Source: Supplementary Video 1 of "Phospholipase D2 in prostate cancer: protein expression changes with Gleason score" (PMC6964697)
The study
The authors examine phospholipase D2 (PLD2) in prostate cell lines, patient-derived prostate cancer cells and prostate tissue, and test what inhibitors of PLD1 and PLD2 do to cell viability, colony formation and migration.

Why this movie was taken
It is part of the scratch-wound assay. Patient-derived prostate epithelial cells from one biopsy were grown on collagen to about 90% confluence, scratched with a pipette tip, rinsed and treated. Columns: Control (DMSO); E (EVJ, PLD1 inhibitor, 10 µM); J (JWJ, PLD2 inhibitor, 10 µM); EJ (both, 10 µM each). Rows A to C appear to be the triplicates. Imaging is label-free quantitative phase (Livecyte), so there is no fluorescent marker; cells are bright on black. Red, blue and green outlines are software overlays around cells near the wound; the paper does not explain these colours. One image every 15 min for 24 h; the clock appears to read days:hours:minutes:seconds. Scale bar 500 µm.

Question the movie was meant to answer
How do the wound gap and the cells at its edges behave over 24 h under each treatment?

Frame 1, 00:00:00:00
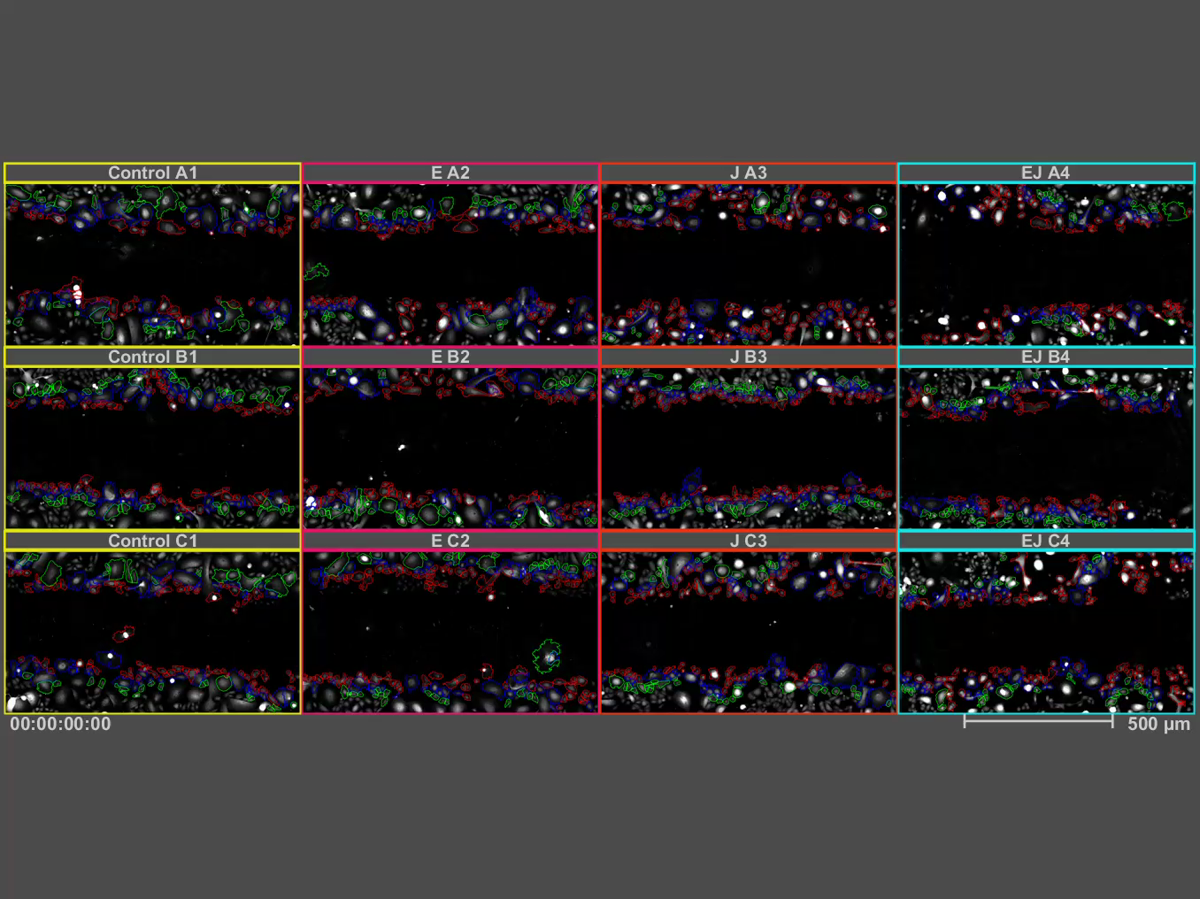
These are patient-derived prostate epithelial cells on collagen, a sheet that has just lost neighbours along one strip. In epithelia generally, this free edge releases contact constraints: border cells polarise, push Rac- and actin-driven lamellipodia over the matrix, grip it through integrins and draw followers along by cell-cell adhesion. Phospholipase D feeds this machinery by converting phosphatidylcholine to phosphatidic acid, a lipid that helps control actin rearrangement, vesicle traffic and migration (PMC6401089). Blocking PLD1, PLD2 or both asks which isoform these cells need to close the gap. Over 24 h, division could also contribute, and drug toxicity could slow closure.

At time zero the wound is open in all twelve wells, but the gaps are not equal: they run from roughly 200 to 320 µm, widest in E B2, E C2 and EJ B4, so wells do not start from the same distance. The margins are fairly straight and ragged, with no obvious organised advance. The population is mixed: many small, compact cells sit among large, well-spread ones, probably reflecting different proliferative or differentiation states. Because phase signal follows dry mass per area, the brightest round bodies are thick cells, either dividing, loosely attached or dying. They already seem more common in some J and EJ wells, especially EJ A4 and C4, so later rounding there cannot automatically be blamed on the drug. A few stranded cells or fragments remain inside the gap.

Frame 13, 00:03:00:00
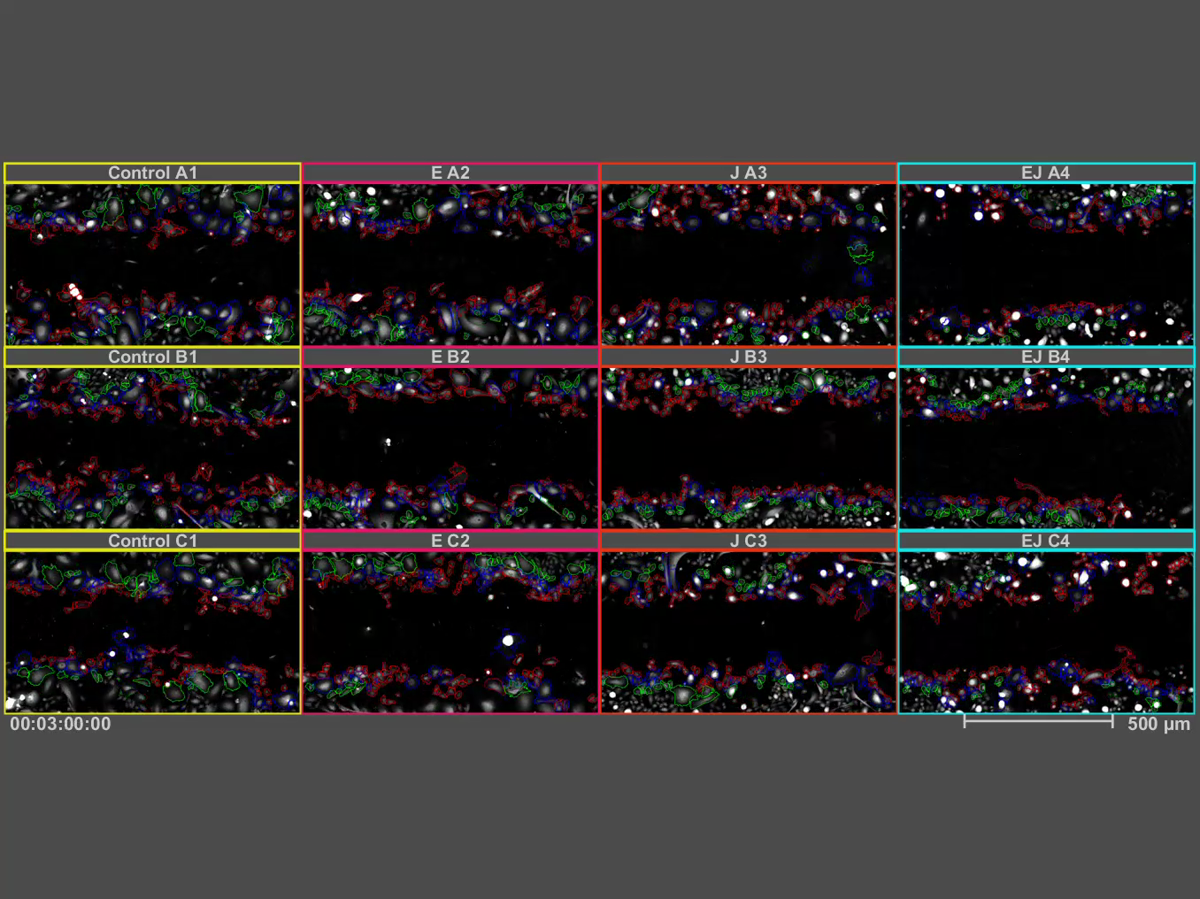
The border cells have begun to polarise and crawl into the space, most clearly in the controls. In Control B1 both once-straight margins are now uneven, and small elongated cells from the lower edge have moved some tens of micrometres onto bare collagen, some of them apparently separated from their neighbours. The advance builds gradually and comes from individuals and small groups, so loosely coupled migration, probably led by lamellipodia, fits better than a sheet moving as one. Its early start and the cells' stretched shapes favour motility over division.

Cells under EVJ also send out short projections. The JWJ and double-treated edges remain straighter; the spurs outlined in J C3, EJ B4 and EJ C4 last only one frame around faint texture and are probably not cell outgrowths. That hints that PLD2 activity supports early edge movement, but JWJ and the slower EVJ wells have gained about equally little, and every gap is still open. Many thick, round cells persist in J and EJ wells, so poorer attachment or health could also slow them. In E C2, the stranded cell is compact by the next frame and later shifts about 70 µm within 15 minutes, suggesting weak attachment.

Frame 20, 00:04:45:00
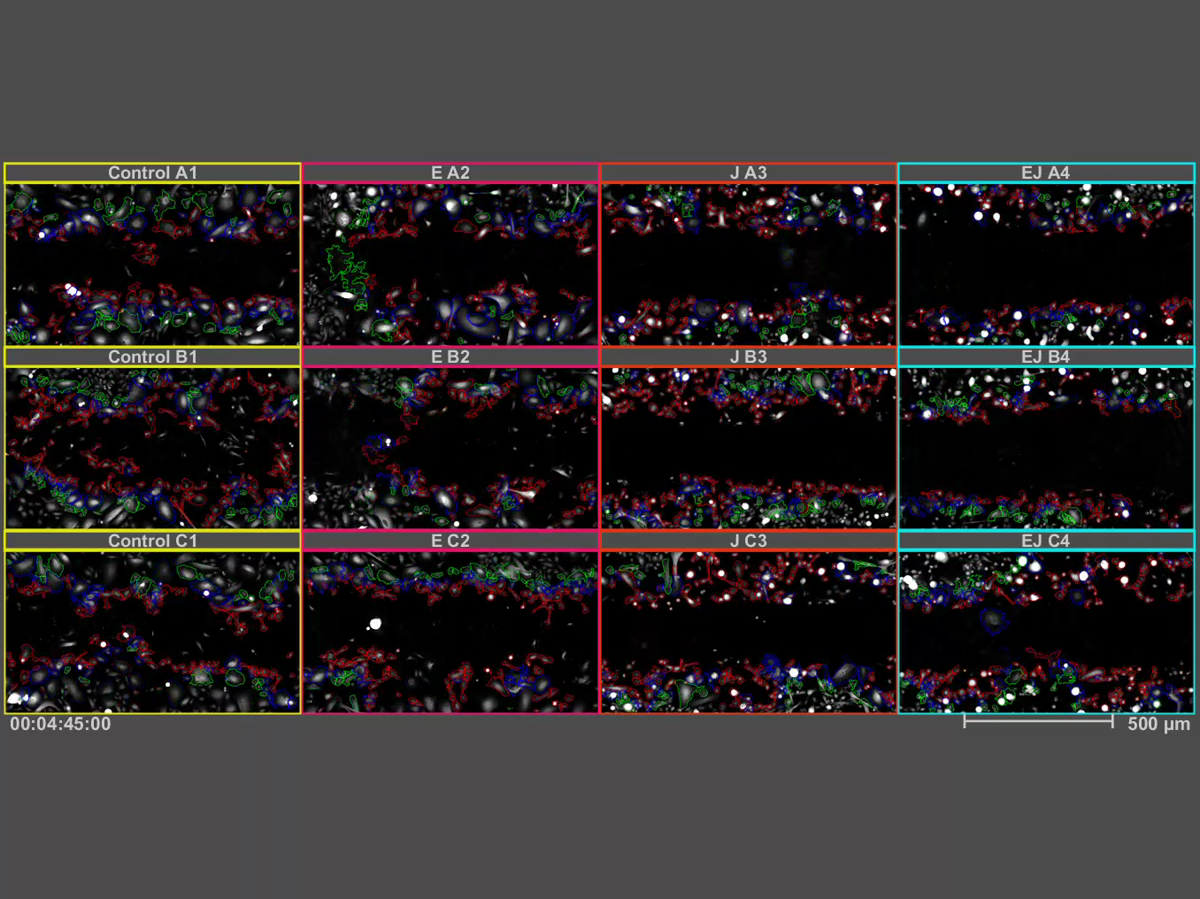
Small, elongated cells are now doing most of the work, and EVJ-treated wells are keeping pace with the controls. In Control B1 these cells advance from both margins and a loose group of them lies in mid-gap, while the large, flattened cells mostly stay behind. This strengthens the case for loosely coupled crawling. The small cells probably form fewer firm adhesions and turn them over faster. Control C1 narrows more locally, and Control A1 lags.

Under EVJ, small cells reach into the gap in all three wells, most in E C2, where the gap is about as occupied as in Control B1 and C1. Outlines spanning the wound in E A2, E B2 and J A3 come and go between frames, so they are not evidence of lasting cell bridges. JWJ edges have gained less, with a few small cells leaving the margins of J B3 and J C3, and the double-treated edges have barely advanced. This is consistent with a PLD2 requirement, though their many thick, round cells still leave poor health as an alternative.

The stranded cell in E C2 stays round as it slides over 400 µm along the wound in uneven steps, up to about 160 µm in 15 minutes. That is too fast for epithelial crawling and supports passive drift of a poorly attached cell.

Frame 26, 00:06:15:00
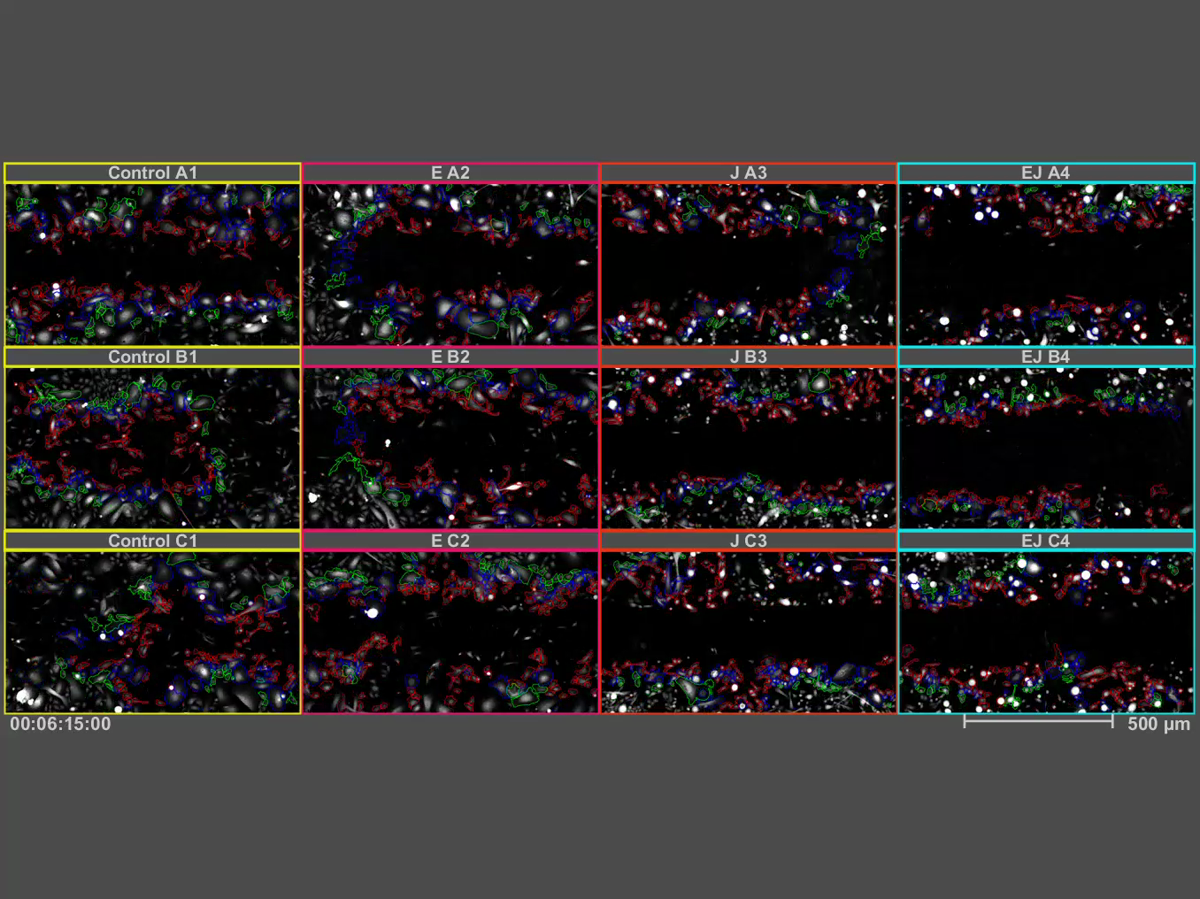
In two control wells, small motile cells from opposite margins are now mingling, so the wound is filling by scattering rather than by two sheets meeting. In Control B1, slender separate cells span one end of the wound, and a looser group does the same in part of Control C1. Bare collagen remains between them, so the software's shortened wound outline there marks sparse occupation, not a restored epithelium. Probably each cell keeps cycling its protrusions and adhesions without waiting for followers.

Control A1 is still open along its length. The mix of cells along each margin probably matters as well as the drug. Under EVJ, E C2 has local advances from its lower edge and its gap is now as populated as those of the faster controls, while most J and EJ gaps stay wide, still consistent with slowed migration or poor health.

The drifting round cell in E C2 has nearly stopped but has not spread. It may have caught weakly on the matrix, or fluid movement may have eased.

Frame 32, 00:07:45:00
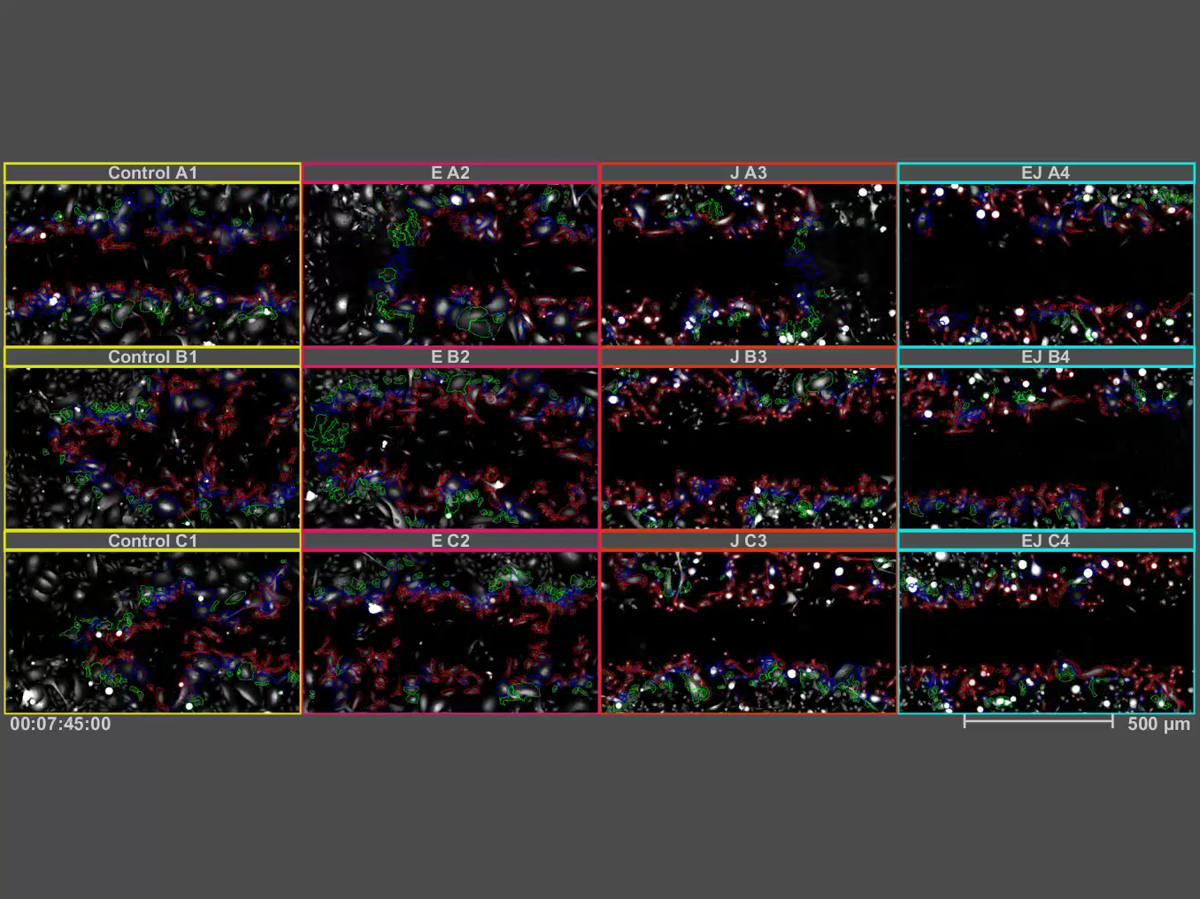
The same scattering mode is now starting in Control A1, where a few small cells have left the margins and sit in the gap while most of the border holds its place. A1 is therefore probably delayed rather than unable to respond. Control B1 keeps filling with separate, slender cells, but bare collagen remains between them. The software's outline there switches between different stretches of wound, so its jumps are not sudden closure or reopening.

EVJ-treated cells are still advancing: in E C2 and E B2, small cells from both margins have narrowed parts of the gap. PLD1 activity therefore does not look essential for this crawling, assuming the inhibitor is working. J and EJ gaps remain wide, yet J B3 and EJ B4 now have short outgrowths, so protrusion is slowed rather than abolished. Incomplete inhibition, other phosphatidic acid sources or poor health could all fit.

The formerly drifting cell in E C2 stays in place and ends irregular in outline, possibly from early attachment, though blebbing is also possible.

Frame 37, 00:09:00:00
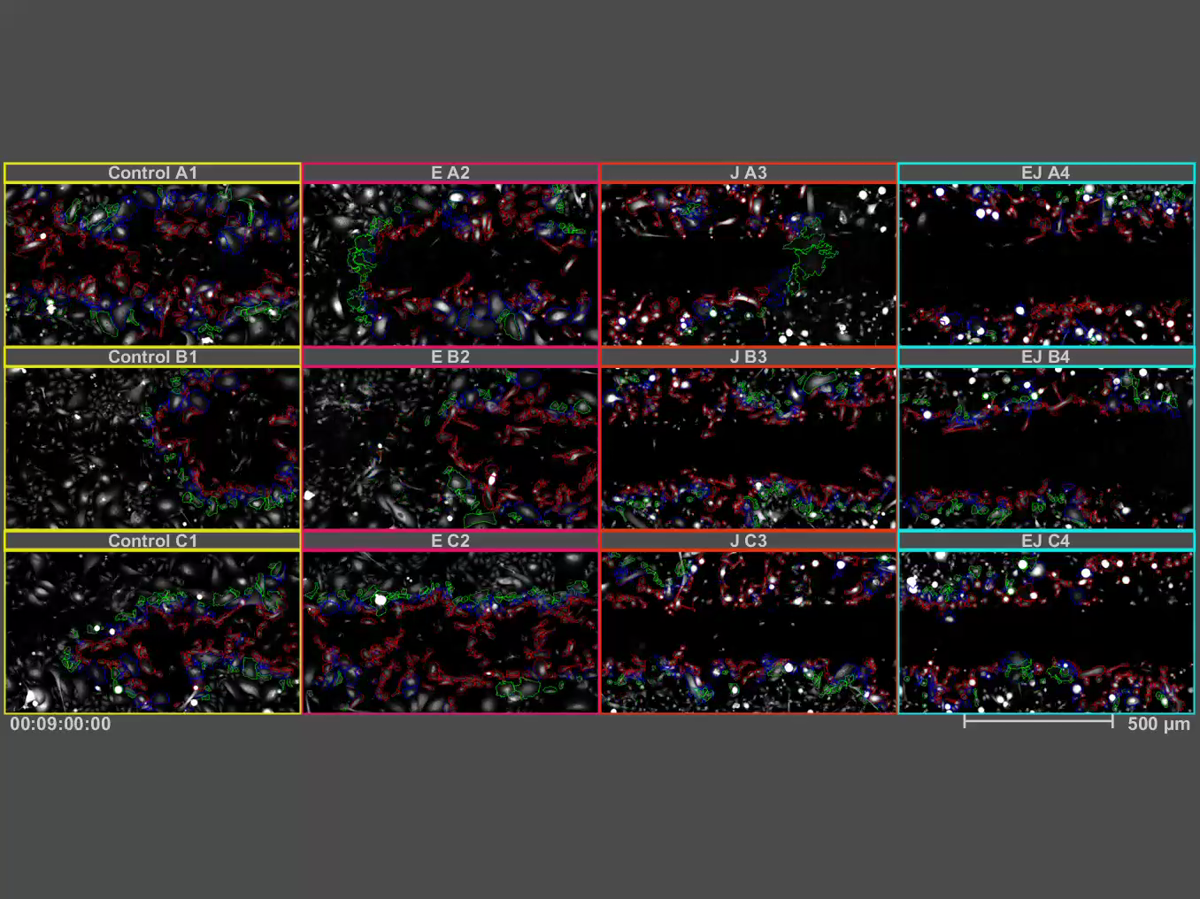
Small, motile cells keep leaking off both margins, and in Control B1 enough of them now occupy one half of the former wound that the remaining gap is a rounded pocket. They are still separate, slender cells with bare collagen between them, so this is colonisation before any rebuilding of a continuous layer. Control A1 is catching up, with cells from both borders now well into its gap, which supports delay rather than inability.

Under EVJ, small cells in E B2 have populated one end of the wound much as in Control B1, and E C2 keeps narrowing. The outline's abrupt retreat in E B2 follows a gradual build-up of cells. E A2 stays largely open, no more occupied than J B3, so starting cell mix probably still matters.

JWJ-treated cells are slowed but not stopped: single small cells continue to come off the margins, including in J A3, without reaching mid-gap. Double-treated gaps change little and stay emptier. The two conditions are therefore beginning to separate, which fits a PLD2 contribution only in part, and poor health remains possible. The once-drifting cell in E C2 is compact again as the margin reaches it, which weakens my early-attachment reading.

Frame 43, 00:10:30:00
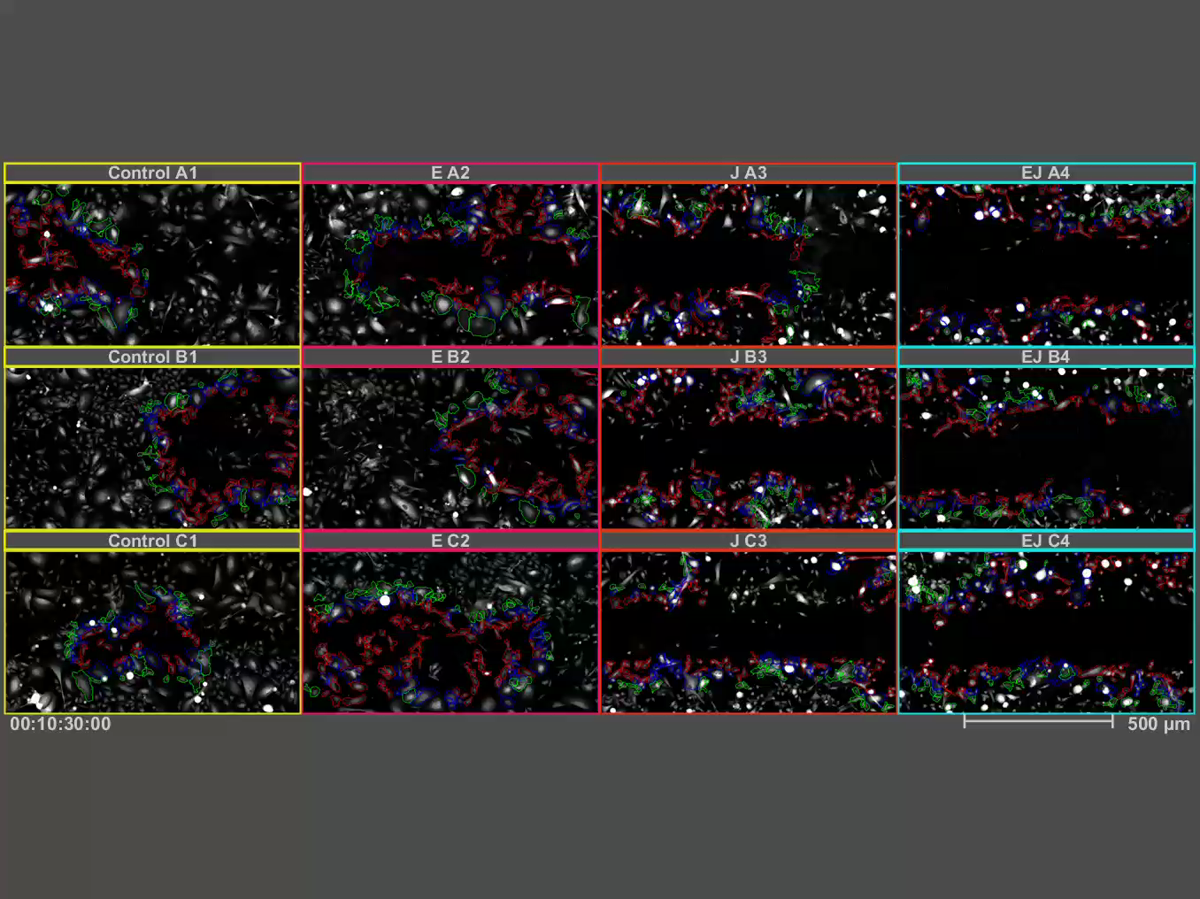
Control cells have now colonised the wound in parts of all three replicates. In Control A1, separate elongated cells from both borders are scattered across the middle and one end of the gap, confirming that this well was delayed, not unresponsive. Their long axes point in several directions, so cells that have left the margin probably lose the free-edge cue and wander more, spreading out without sealing the layer. The outline's sudden withdrawal there follows gradual infiltration. Control C1 has narrowed to a small enclosed pocket, whereas Control B1's pocket shrinks little.

Under EVJ, small cells now meet across one end of E C2, and E B2 stays sparsely populated, further evidence that PLD1 is dispensable for this crawling if the drug is working. E A2 still lags.

The two slow conditions are not alike. Under JWJ alone, small cells have detached from the margins and lie scattered in the outer parts of the gap, notably in J B3 and along the upper edge of J C3, though few reach the middle. Double-treated cells make only short outgrowths around nearly empty collagen. The outline crossing J A3 marks no cell bridge. This graded response fits slowing by PLD2 inhibition with something further lost when PLD1 is also blocked, but persistent thick, round cells keep poor health in play.

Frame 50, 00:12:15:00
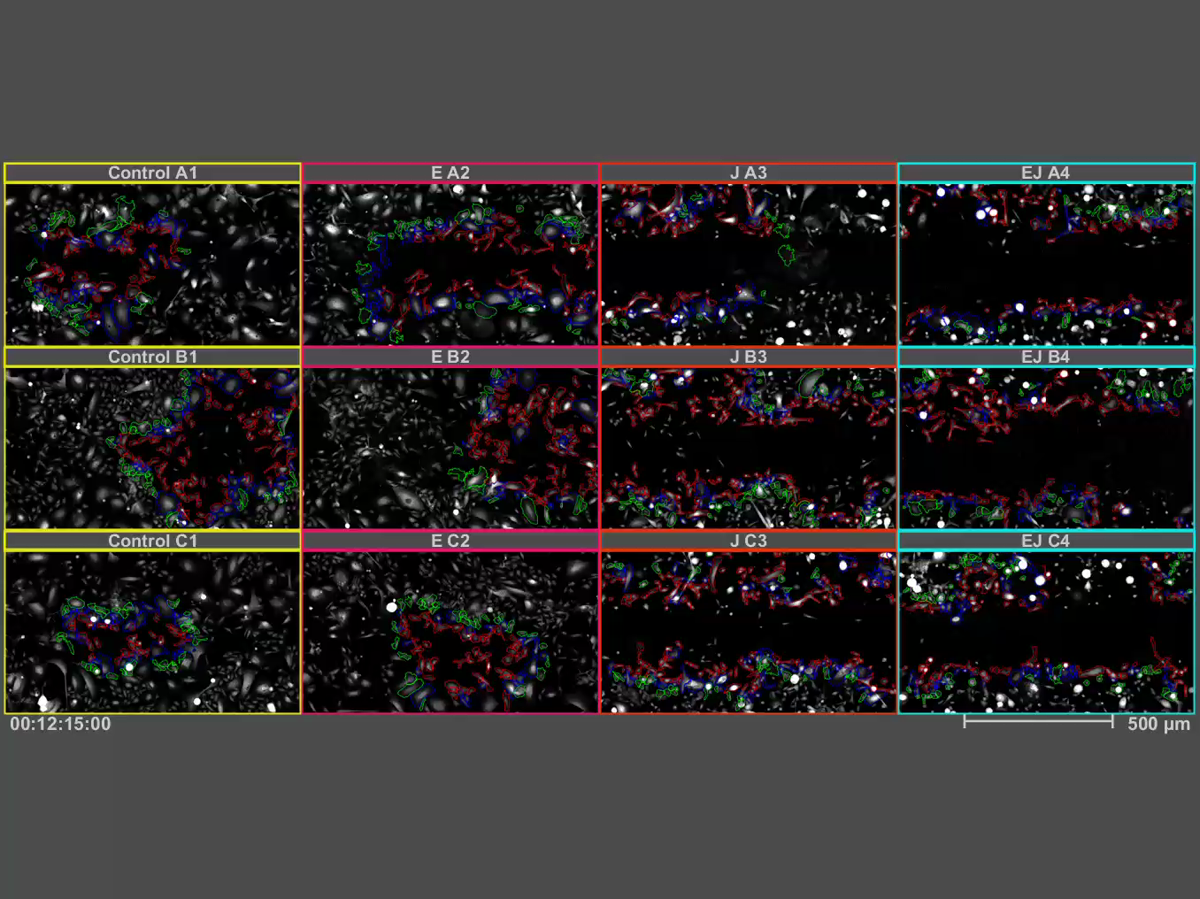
Control and EVJ wells keep gaining cells, and under EVJ the middle of the wound is filling fast: in E B2 and E C2 small cells now cover about twice as much of the central strip as at 10 h 30 min. In Control A1, cells from both borders have squeezed the remaining opening to a narrow slot, and more small cells have entered Control B1's pocket. In Control C1 the outlined pocket looks stable, yet cells go on accumulating in the middle of the wound, so the outline understates the advance. The outline in E C2 switches from one stretch of sparsely filled wound to another, so its jump is not sudden closure.

Cells in view have also become more numerous in these wells, by about a quarter in Control A1 and more than two-fold in E B2, without the margins thinning. Crawling from the visible edges alone cannot explain this; division, entry from beyond the field or both must add cells.

JWJ wells remain open but not static: elongated cells reach a little further from the margins in J B3 and J C3, and cell number rises modestly. In EJ wells it hardly changes. PLD2 inhibition therefore probably reduces productive advance more than protrusion itself, although reduced growth and poor health also fit. The faint patch in J A3's gap is probably background, since similar texture lay there on bare collagen at the start.

